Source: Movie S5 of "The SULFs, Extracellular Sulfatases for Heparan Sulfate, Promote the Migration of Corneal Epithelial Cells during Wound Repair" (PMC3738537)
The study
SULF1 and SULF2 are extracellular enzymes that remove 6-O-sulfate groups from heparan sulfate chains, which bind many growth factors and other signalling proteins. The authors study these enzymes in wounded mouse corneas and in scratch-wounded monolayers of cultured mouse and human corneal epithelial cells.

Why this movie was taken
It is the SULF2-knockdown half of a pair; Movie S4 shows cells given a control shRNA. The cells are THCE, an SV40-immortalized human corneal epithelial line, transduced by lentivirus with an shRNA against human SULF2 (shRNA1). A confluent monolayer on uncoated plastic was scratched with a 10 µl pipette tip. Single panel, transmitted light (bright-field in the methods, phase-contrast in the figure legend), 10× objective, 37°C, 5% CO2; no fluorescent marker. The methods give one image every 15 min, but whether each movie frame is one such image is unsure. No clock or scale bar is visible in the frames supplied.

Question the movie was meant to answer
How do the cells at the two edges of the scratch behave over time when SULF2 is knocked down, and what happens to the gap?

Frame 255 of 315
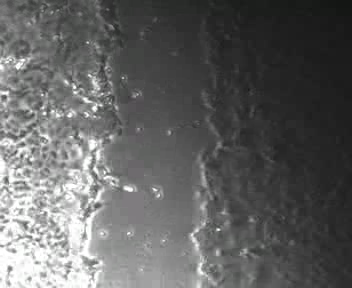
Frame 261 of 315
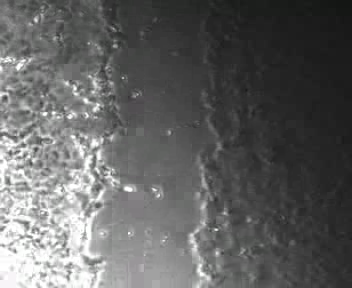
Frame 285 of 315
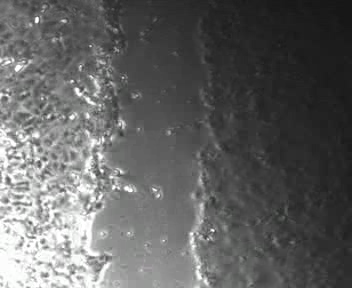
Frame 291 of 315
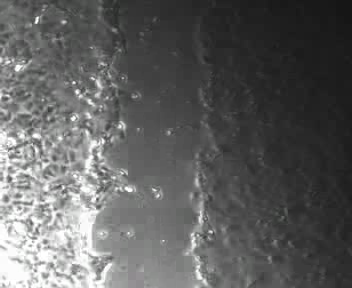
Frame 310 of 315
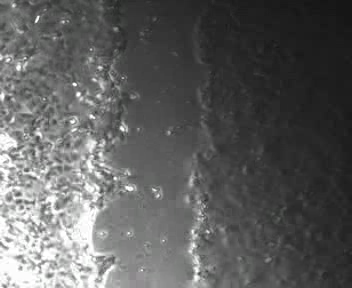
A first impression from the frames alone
A smooth concave bay forms between two protruding points, and its floor barely advances. Seen: the formerly straight margin becomes a smooth, bright-rimmed arc bounded by the clump region and a sharp cusp at the lip. A second, shorter arc lies beyond the cusp. Both ends extend past the floor of the bay, which stays close to the original wound line to the end. The notes report the lip and the filling notch but not this arc. Established: epithelial edges between firmly attached points can form concave arcs with a contractile actin cable. Inference: the bay may be an edge under line tension, held by two outlets, and it may slow local closure. A thick rolled rim or residual ridge would also give a smooth bright contour.

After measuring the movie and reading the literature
A bay left behind at a stuck edge
In one film of wounded human cornea cells with little SULF2, a stretch of wound edge that hardly moved for about 16 hours ended as a smooth hollow because the edge on either side of it moved forward, so the hollow did not cause the first standstill, and what keeps it back later is unknown.

A confluent sheet of SULF2-knockdown corneal cells was scratched, and its left margin started as a straight bright rim. The first reader described a late smooth bay between two projecting points with a floor that barely advanced, and proposed an edge under line tension that might slow closure. No stain, height or recoil test exists for this film, so tension itself cannot be tested.

The bay is real: one bay, in one movie. The middle of its floor begins and ends at x=92.8 px, while the lip below moves from about 90 to 114 px and the knob above from 94 to 107 px. Debris in the gap moves no more than about 1-2 px, so drift is excluded. The timing needs narrowing. A notch with a steep lip is visible from about frame 240, but four edge definitions agree on a smooth concave arc only from frame 300, with radius roughly 17-53 px.

The floor was already still when the edge was straight, so the arc did not cause the first stall. Nor was the first stall special to this place: the lip rows were just as still until frame 205, with similar flow behind them. The difference came later. In the last 30 frames tissue behind the bay and behind the lip moved equally fast, about 0.9 px per image, but just inside the rim it moved 0.37 px at the bay and 0.87 at the lip. The lip let tissue out and the bay did not. Crowding behind the bay is inferred; the region is partly saturated.

The simplest account is geometric: a stalled margin breaks out in some places and leaves a bay in between. A cable may line the late arc, as at other concave edges, and filling of the corners agrees with that. Tension on a concave arc pulls it forward, which argues against a cable holding the floor back. A cable that prevents new outlets is not excluded. A groove is unlikely, since the double line moved with the tissue and left no fixed trace elsewhere on the margin, but a defect under the bay alone remains possible.

By eye, none of the four other movies shows such a late bay; the control's shallower hollow advances. There is no second knockdown movie. The paper measures gap closure only in the passages read, although a knockdown still in Fig 5A shows a similar uncommented hollow.

Verdict: observation confirmed with narrower timing. The arc as cause of the initial stall is contradicted; tension, and any later brake, are untested. This is an ordinary case of uneven advance.

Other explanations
1. Contractile cable under line tension pinned at two outlets. FOR: smooth rim in the last frames (fit rms 0.4-0.7 px at frames 305-315); corners fill; curvature and local advance correlate weakly positively (r=0.42, 36 overlapping points); such cables are known at concave edges. AGAINST its causing the first stall: the stall came before the curvature, and tension along a concave arc pulls the floor forward (PMC4510701). NOT EXCLUDED: that a cable stops new outlets forming in the bay after frame 205, which would fit equal inflow with breakout only at the lip. Cable present about 0.45; cable slowing local closure late about 0.15. Untestable here.
2. Groove or ridge in the plastic. AGAINST: the straight double line moves with tissue where the edge advances and leaves no fixed line in the median of the last 8 images. A defect only under the bay is not excluded; about 0.1.
3. Thick rolled scratch rim still attached. FOR: bright/dark double rim along the left margin from frame 1. AGAINST it as bay-specific: the same rim lay where the lip later broke out. Compatible with the best explanation; about 0.45.
4. Imaging artefact: excluded for position and late shape, not for rim brightness or width.
5. Specific to SULF2 loss: one movie per condition; cannot tell.

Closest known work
Nearest: PMC4510701 (passages read): concave epithelial edges carry strong continuous actomyosin cables and advance faster, while tissue bulging into the gap advances slower. Same: smooth concave rim, filling corners. Differs: designed gaps, stained actin, mainly MDCK; here the mid-floor is the slowest part. New here is only that descriptive case: one unlabelled bay in a stalled SULF2-depleted corneal scratch.
PMC6110746 (passages read): leader outgrowths emerge at separate margin sites, also after scratching, through pulling followers and local cable breaking. Differs: no stalled bay in passages read.
PMC12527913 (passages read): spontaneous and patterned concave edges show actin and purse-string movement, convex ones crawl. Differs: organelle study, no corneal scratch in passages read.
PMC7283219 (passages read): jamming goes with thickening in corneal epithelial sheets. Differs: no wound bay.
PMC3795020 (passages read): scratch closure in corneal HCET cells with Rho-family knockdown; no arc in passages read.

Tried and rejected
First edge tracker jumped inside the bright sheet; discarded. Gap mask for five movies was caught by debris and failed on low-contrast mouse films; its sag table is not used. From it only the S4 trace is kept, with debris jumps: concave stretches moved 4.68 and convex 3.39 px per 10 frames, sd about 2; suggestive only, and it favours the known curvature rule over my stalled-floor reading. An earlier +0.36 px per 10 frames 'while concave' included bay corners; the middle of the floor shows no consistent gain, so the claim that the floor speeds up is withdrawn. Steepest-gradient edges jumped to inner texture in saturated frames. Lip speed in frames 255-285 is unusable. Four further searches found no closer case.

